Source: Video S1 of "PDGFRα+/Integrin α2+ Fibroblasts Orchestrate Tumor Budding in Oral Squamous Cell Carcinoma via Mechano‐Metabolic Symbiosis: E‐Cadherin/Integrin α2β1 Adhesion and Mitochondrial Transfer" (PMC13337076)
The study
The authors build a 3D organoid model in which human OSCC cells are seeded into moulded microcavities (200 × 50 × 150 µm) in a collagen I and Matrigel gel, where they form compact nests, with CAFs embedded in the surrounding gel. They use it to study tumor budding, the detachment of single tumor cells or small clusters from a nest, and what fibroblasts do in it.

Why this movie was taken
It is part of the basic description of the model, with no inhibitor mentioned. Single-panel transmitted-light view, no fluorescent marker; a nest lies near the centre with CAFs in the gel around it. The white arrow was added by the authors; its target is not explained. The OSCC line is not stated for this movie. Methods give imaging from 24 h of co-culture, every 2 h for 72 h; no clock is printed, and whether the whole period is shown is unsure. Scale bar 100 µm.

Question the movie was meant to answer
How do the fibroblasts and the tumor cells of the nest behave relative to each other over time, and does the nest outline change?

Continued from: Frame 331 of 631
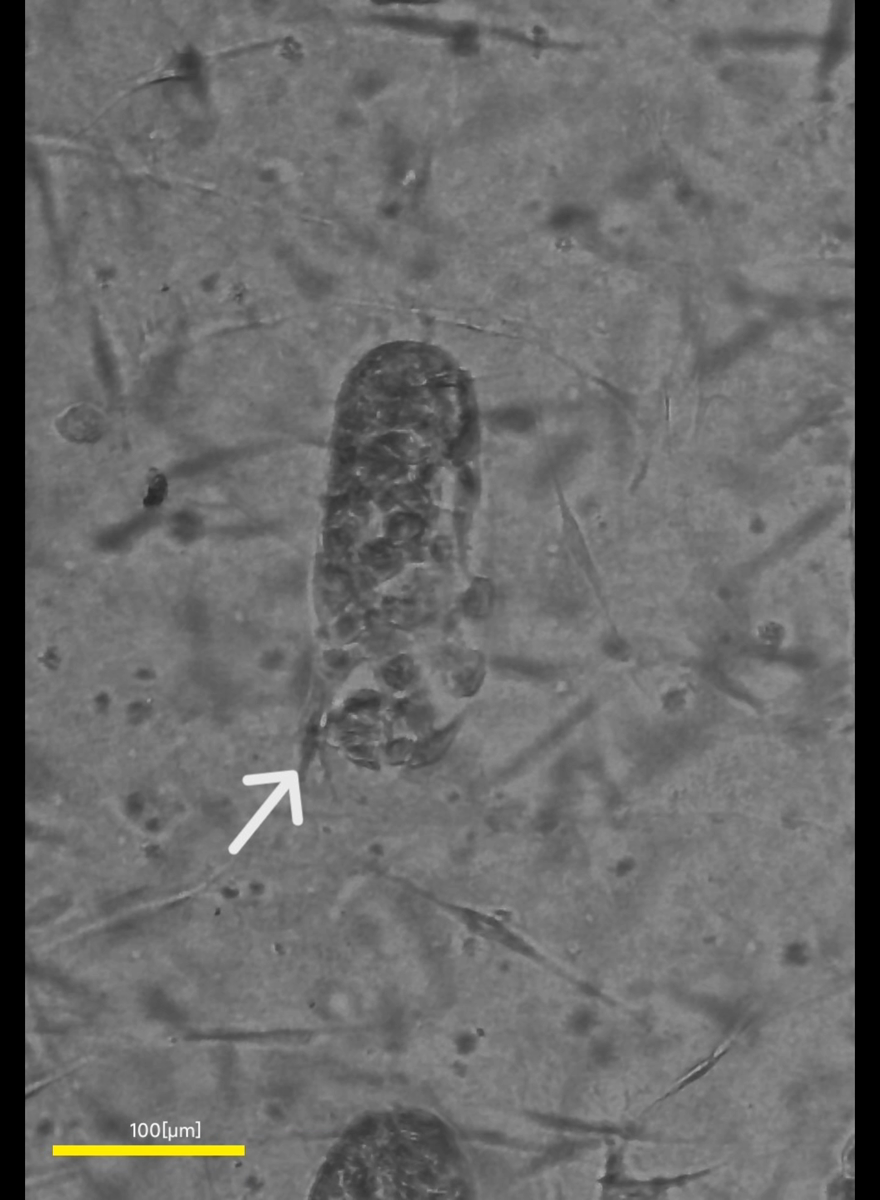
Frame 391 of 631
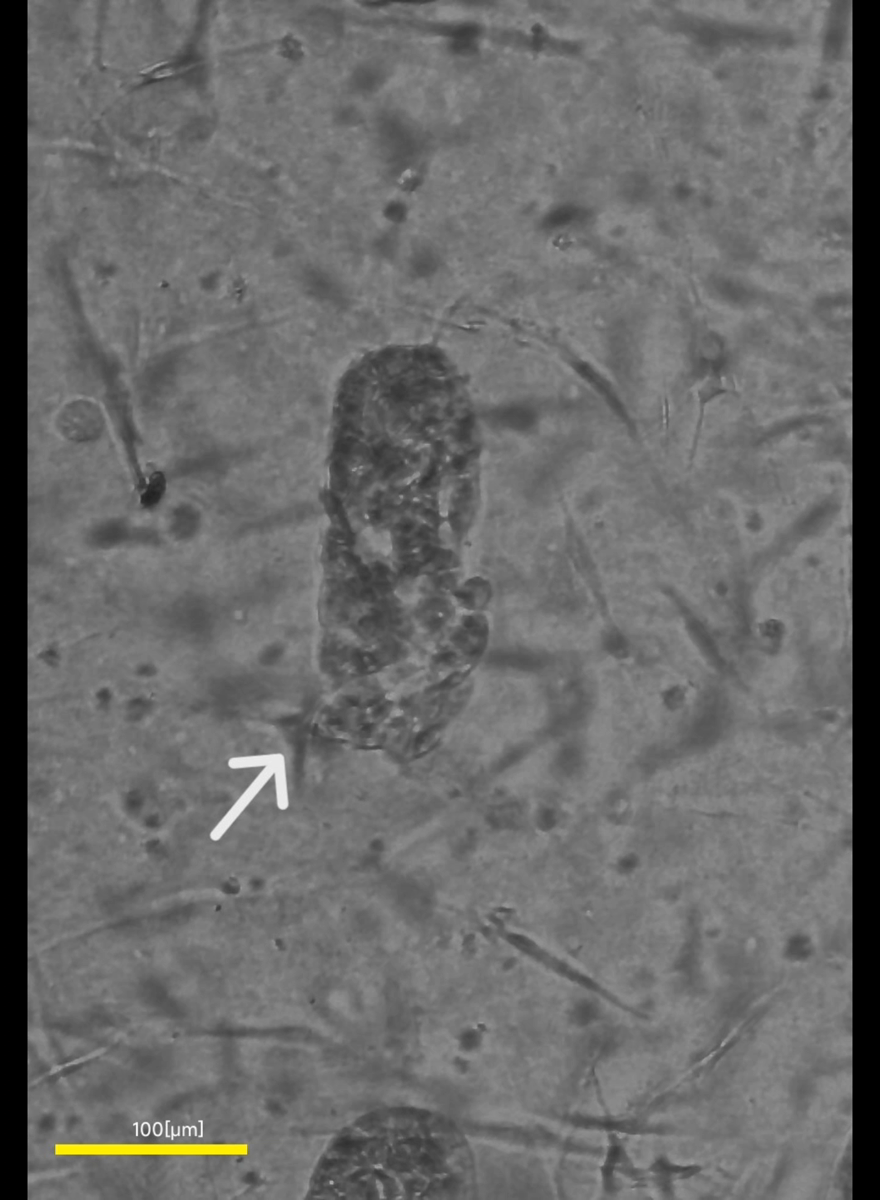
The carcinoma cells close the cleft behind the tip group, so the loosening I described was another reversible exchange of contacts rather than a step toward budding. In the first jump the tip cells flatten into an oval cap and the wide gap shrinks to a narrow slit. In the second, the cap is broadly continuous with the main nest and its cells are harder to tell apart. Renewed cadherin contacts and contractility probably draw them together, making the nest slightly shorter, though focus changes may contribute. A shallow indentation remains beside the marked CAF, and no bud has detached.

That CAF first pulls in its flank-aligned tails and becomes star-shaped, with one point at the cap's corner and others reaching into the gel, then blurs. The cap's corner is now pointed toward it, which suggests adhesion or pulling but does not prove either. At the nest's rounded end, a thin process now bridges toward an arching CAF whose body has thickened, a possible second contact.

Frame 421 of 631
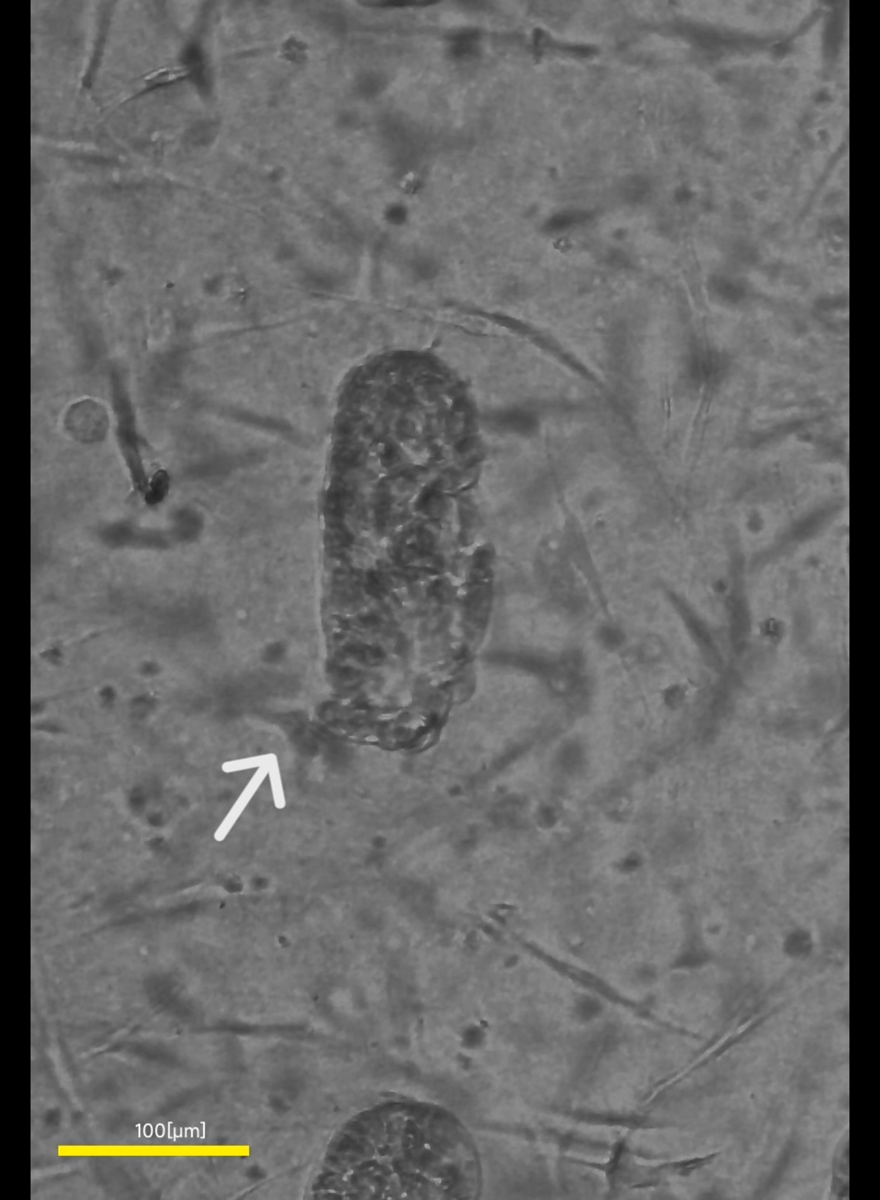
The carcinoma cells tighten into a more continuous nest in a single jump after a held image. A pale hole in the middle of the nest fills in, the rounded cells that bulged from the flank opposite the marked CAF flatten into a smoother margin, and the tip cap loses its tapered point and becomes a thin, curved plate. New contacts and shared cortical tension would probably do this, though a focus change may sharpen cell borders. A paler zone still lies behind the cap, and no bud has detached.

The marked CAF withdraws its downward tail and shifts its blurred body against, or beneath, the cap's corner. The corner remains drawn toward it, consistent with adhesion but still not proof of pulling. At the rounded end, the arching CAF now stretches a long process past the nest, leaving only a short stub on the margin, so the second contact I suggested was brief or only apparent.

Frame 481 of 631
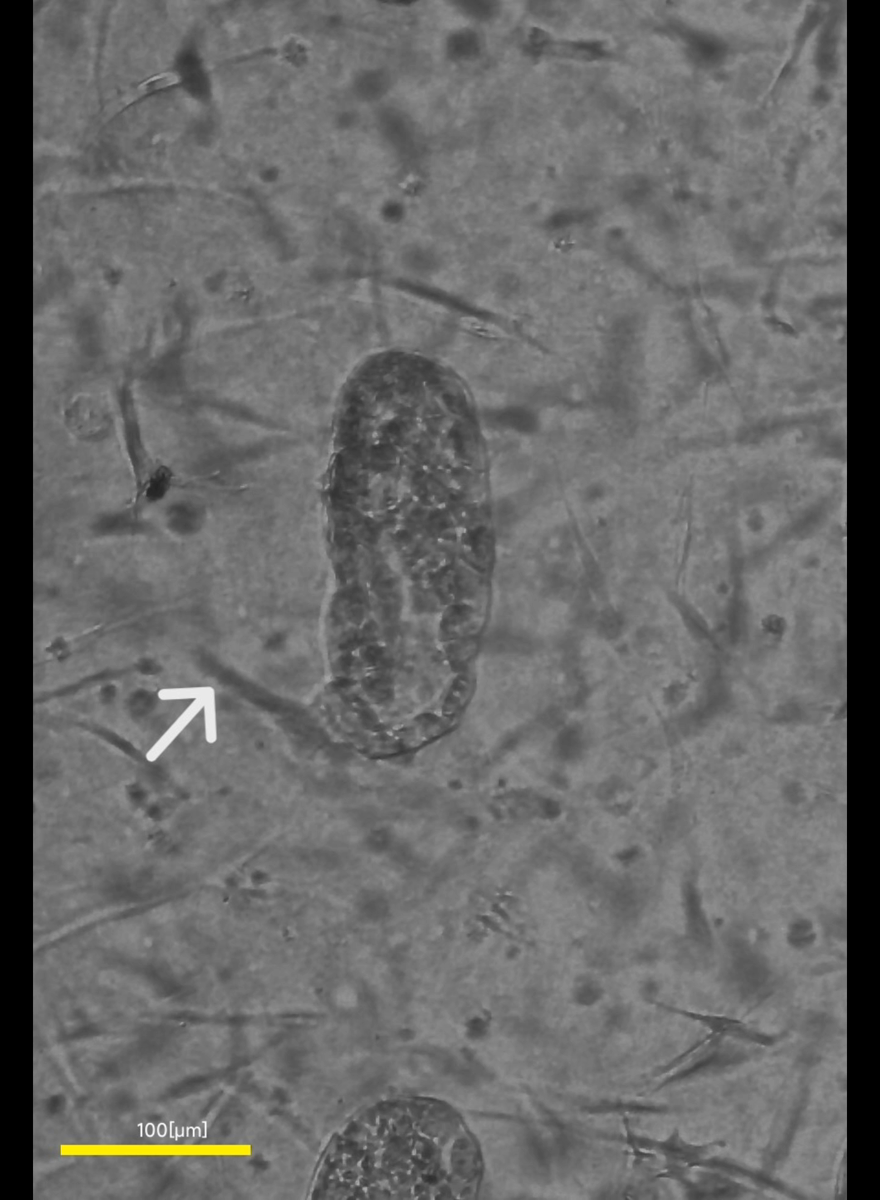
The marked CAF re-polarises along an axis pointing away from the nest. In the first jump it sends processes into the gel while staying linked to the cap's corner, where two rounded, blurred bodies now lie side by side. One is probably its own cell body and the other a second CAF, though a recent division is possible, so identity here is less certain. In the second jump a straight spindle roughly 90 µm long remains, with its inner end overlapping that corner. This would fit traction between gel and nest, or the start of departure. The corner is now a rounded lobe rather than a drawn-out point, so sustained pulling looks less likely, and no carcinoma cell is seen to follow the CAF outward.

The carcinoma cells first loosen, with rounded cells inside and a notch on the opposite flank, then form a smooth, continuous margin. The cap merges into a thin curved rim around a pale, cell-poor interior, probably because cells adhere to the cavity wall and to each other. A focus change may contribute, and a true lumen is unproven. At the rounded end, the arching CAF has shortened and the marginal stub is gone. No bud has detached.

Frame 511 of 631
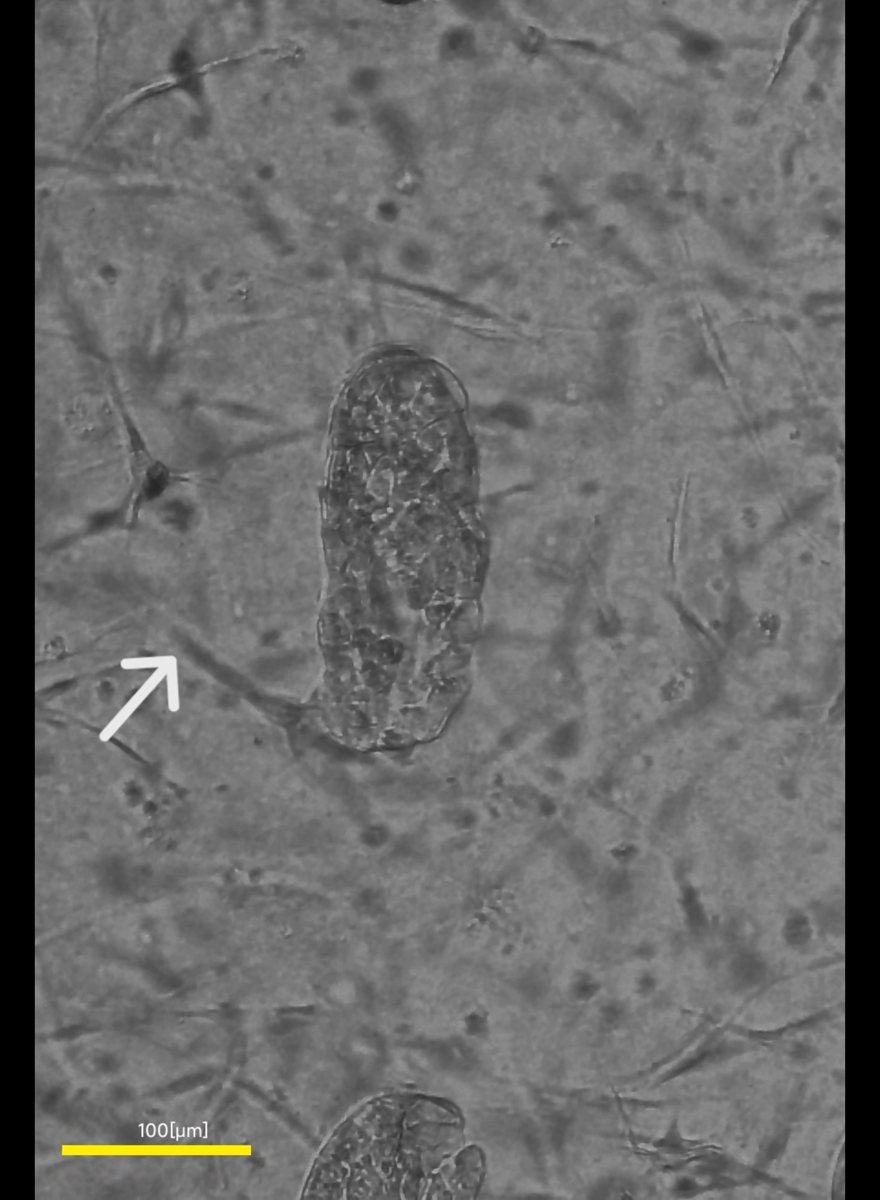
The marked CAF stretches further from the nest without letting go. In a single jump after a held image, its outer tip advances roughly 10 µm into the gel and the body thins, while its inner end becomes dense and branched where it meets the cap's corner. A cell leaving would normally draw in its rear, so this persistent end favours a foothold on carcinoma cells or nearby matrix over the start of departure I suggested. A blurred limb also runs beneath the tip, but a separate cell seems to lie there, so I would not count it as part of this foothold. The corner is not clearly pulled outward, so any force on the nest is small or carried by the gel.

The carcinoma cells partly refill the pale interior behind the cap, with polygonal cells and a dark cluster now visible there. This weakens the idea of a lumen, though focus may contribute. The nest keeps its overall length and width, and no bud has detached.

In the neighbouring nest, a deep cleft now sets off a rounded lobe, probably from local loss of cell contacts. The lobe still appears attached, but the view cuts off its base.

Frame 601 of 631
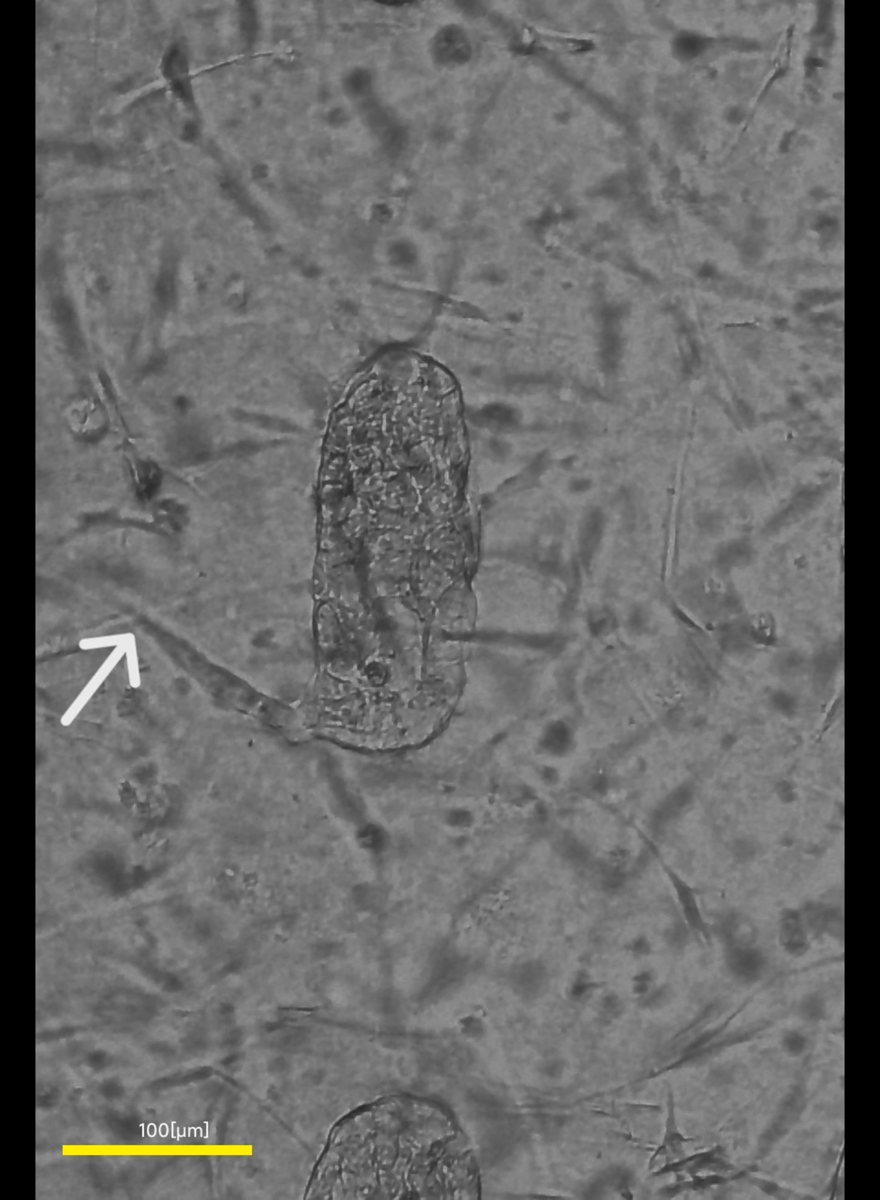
The carcinoma nest appears to begin growing out along the marked CAF. In the first of three jumps a short, broad, textured segment, about 30 µm long and 16 µm wide, lies outside the cap's corner, its sharp edges continuous with the nest margin and its outer end passing into the blurred CAF. It then lengthens to roughly 45 µm while the CAF's outer tip moves on by about 10 µm per jump, so the two together span some 110 µm. The segment is probably one or a few carcinoma cells following the CAF, as when CAFs lead collectively migrating head and neck carcinoma cells (PMC7140612). Without a label it could instead be the CAF's own inner end coming into focus. It stays attached, so it is an outgrowth rather than a released bud. Beneath the cap lies a separate, blurred CAF, and another spreads over the nest's rounded end.

The nest's length and width barely change. Its grainier texture, which the neighbouring nest and gel share, may come largely from focus. A cell-poor gap reopens behind the flattened cap, crossed by a thin strand and holding a dark, granular round cell, possibly dying. A straight CAF process overlaps the opposite flank there; entry is unproven because depth is unresolved.

In the neighbouring nest, the lobe is drawn back in stepwise: its notch shallows over two jumps and is nearly flush by the third, probably through restored contacts, although movement out of focus could contribute.

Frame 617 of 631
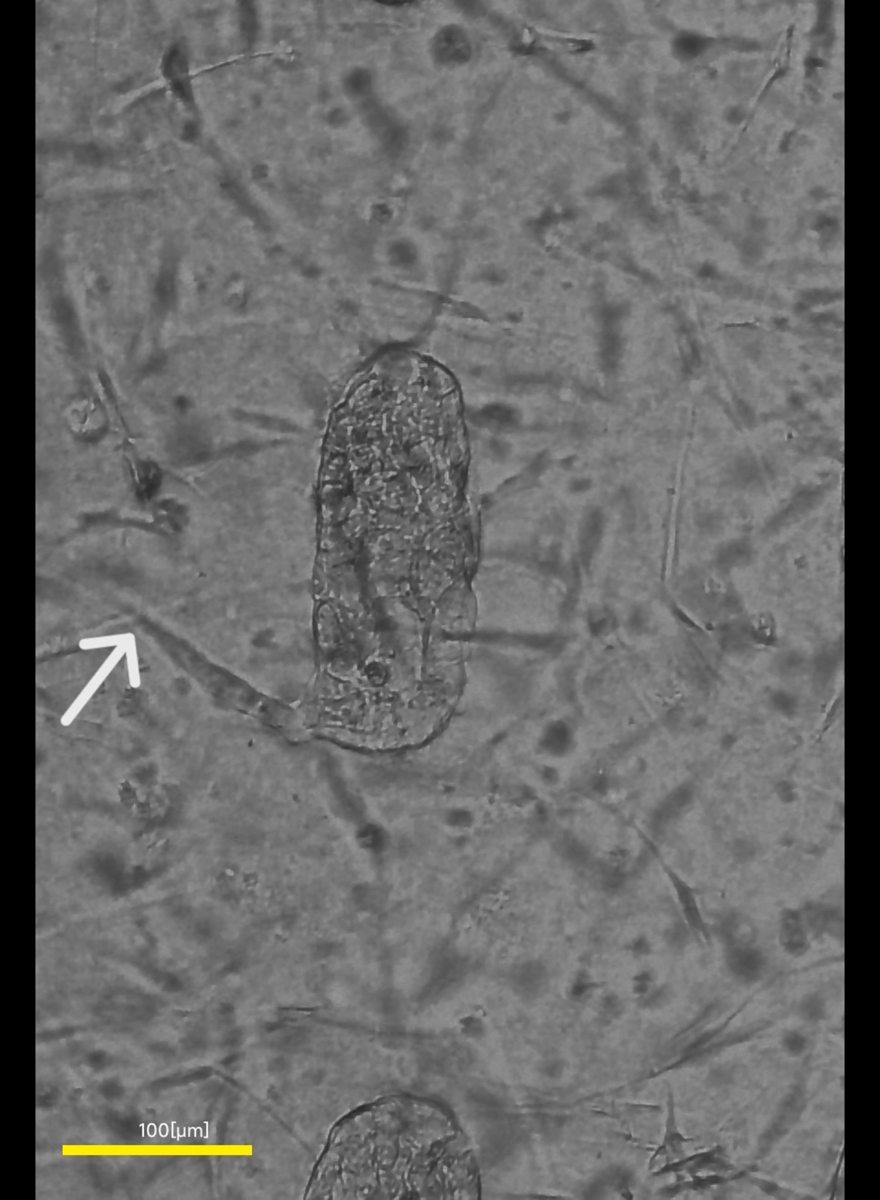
Neither the carcinoma cells nor the CAFs have visibly moved. The marked CAF and the broad segment behind it still run from the cap's corner into the gel, and the cap, the thin strand across the gap and the smooth nest margin are all the same. Even blurred processes and fine tips are identical, so this is almost certainly one held image rather than a resting state. With holds of 30 frames, it is probably the movie's last time point.

The system therefore seems to end with a CAF that reached the nest, changed shape repeatedly and then moved back out with a probable short outgrowth of carcinoma cells behind it. The nest itself rearranged reversibly while becoming about a tenth shorter. Adhesion and pulling between the two cell types remain plausible but unproven, and this outgrowth is still attached, so no bud has visibly been released.

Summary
Carcinoma cells and CAFs share a gel but hold together differently: the tumor cells form a cohesive nest, probably through cadherins, while the CAFs move singly, probably by integrin traction on collagen. At frame 1 the nest is incompletely packed, with two cells isolated at the cavity tip. By frames 91–121 these cells have joined the nest along one flank. The tip group then repeatedly loosens and reconnects: a thin neck by 211, contacts restored by 271, a cleft at 331, closure by 391–421, and a gap again by 601. The marked CAF reaches the tip margin by 181–211, compacts by 271, spreads along the flank at 331, and from 481 stretches back into the gel. From 541 a broad, textured segment continuous with the nest corner lies behind it, probably carcinoma cells following the CAF; CAF and segment together span about 110 µm by 601. No bud detaches.

Each image is held for 30 frames, giving 21 images, or roughly 40 h if they are 2 h apart. That timing is inferred, because no clock is printed.

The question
The movie answers this partly. CAFs are the mobile population: the marked one travels to the nest (frames 121–181), stops and changes shape there (211–421), then extends outward (451–601). The carcinoma cells mainly exchange places and contacts within the nest until a probable outgrowth forms at the corner the CAF had occupied (541–601). The outline does change: protrusions and indentations come and go (91, 331), the margin ends smoother (481, 617), an attached outgrowth appears, and the nest shortens from about 235 to 215 µm, mostly between 211 and 421.

The order, CAF arrival, long stay, outward move, then outgrowth, fits a CAF leading carcinoma cells out. CAFs are known to lead collective migration of head and neck carcinoma cells (PMC7140612), and in the paper's second movie a broad, cell-filled strand likewise extends from a nest along a CAF that had long touched it. Junctions, pulling, CAF entry and the identity of the outgrowth remain unproven in one unlabelled plane. With no CAF-free nest shown, CAFs cannot be credited with these changes.

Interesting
1. The outgrowth forms where the marked CAF had stayed, and lengthens from about 30 to 45 µm as the CAF moves off (541–601). Carcinoma cells may be pulled along or may follow a track in the matrix. I am confident of the place and order, moderately sure that these are carcinoma cells, and have low confidence in pulling, because the segment could be the CAF's own inner end and two blurred bodies at the corner at 451 make its tracking less certain. Confocal imaging of labelled cells, N- and E-cadherin staining, and laser cutting of the CAF while watching for recoil would test it.

2. The incompletely filled tip opens and closes repeatedly while the nest shortens. Weak, renewable contacts under contractile tension could explain both, and may mark where buds could form; a second blurred CAF process meets the opposite flank here from 211 on. I am moderately sure of the remodelling, less of each gap because focus varies. Compare fully and partly filled cavities, with and without CAFs or a myosin inhibitor, using labelled membranes.

3. Granular clusters and dark round bodies become more common in the gel through the movie (compare 1 with 481 and 617). They could be dying CAFs, shed fragments or cells out of focus, and sharper late images may exaggerate the rise. Confidence is low. A live caspase reporter with labelled CAFs and z-stacks would distinguish these.

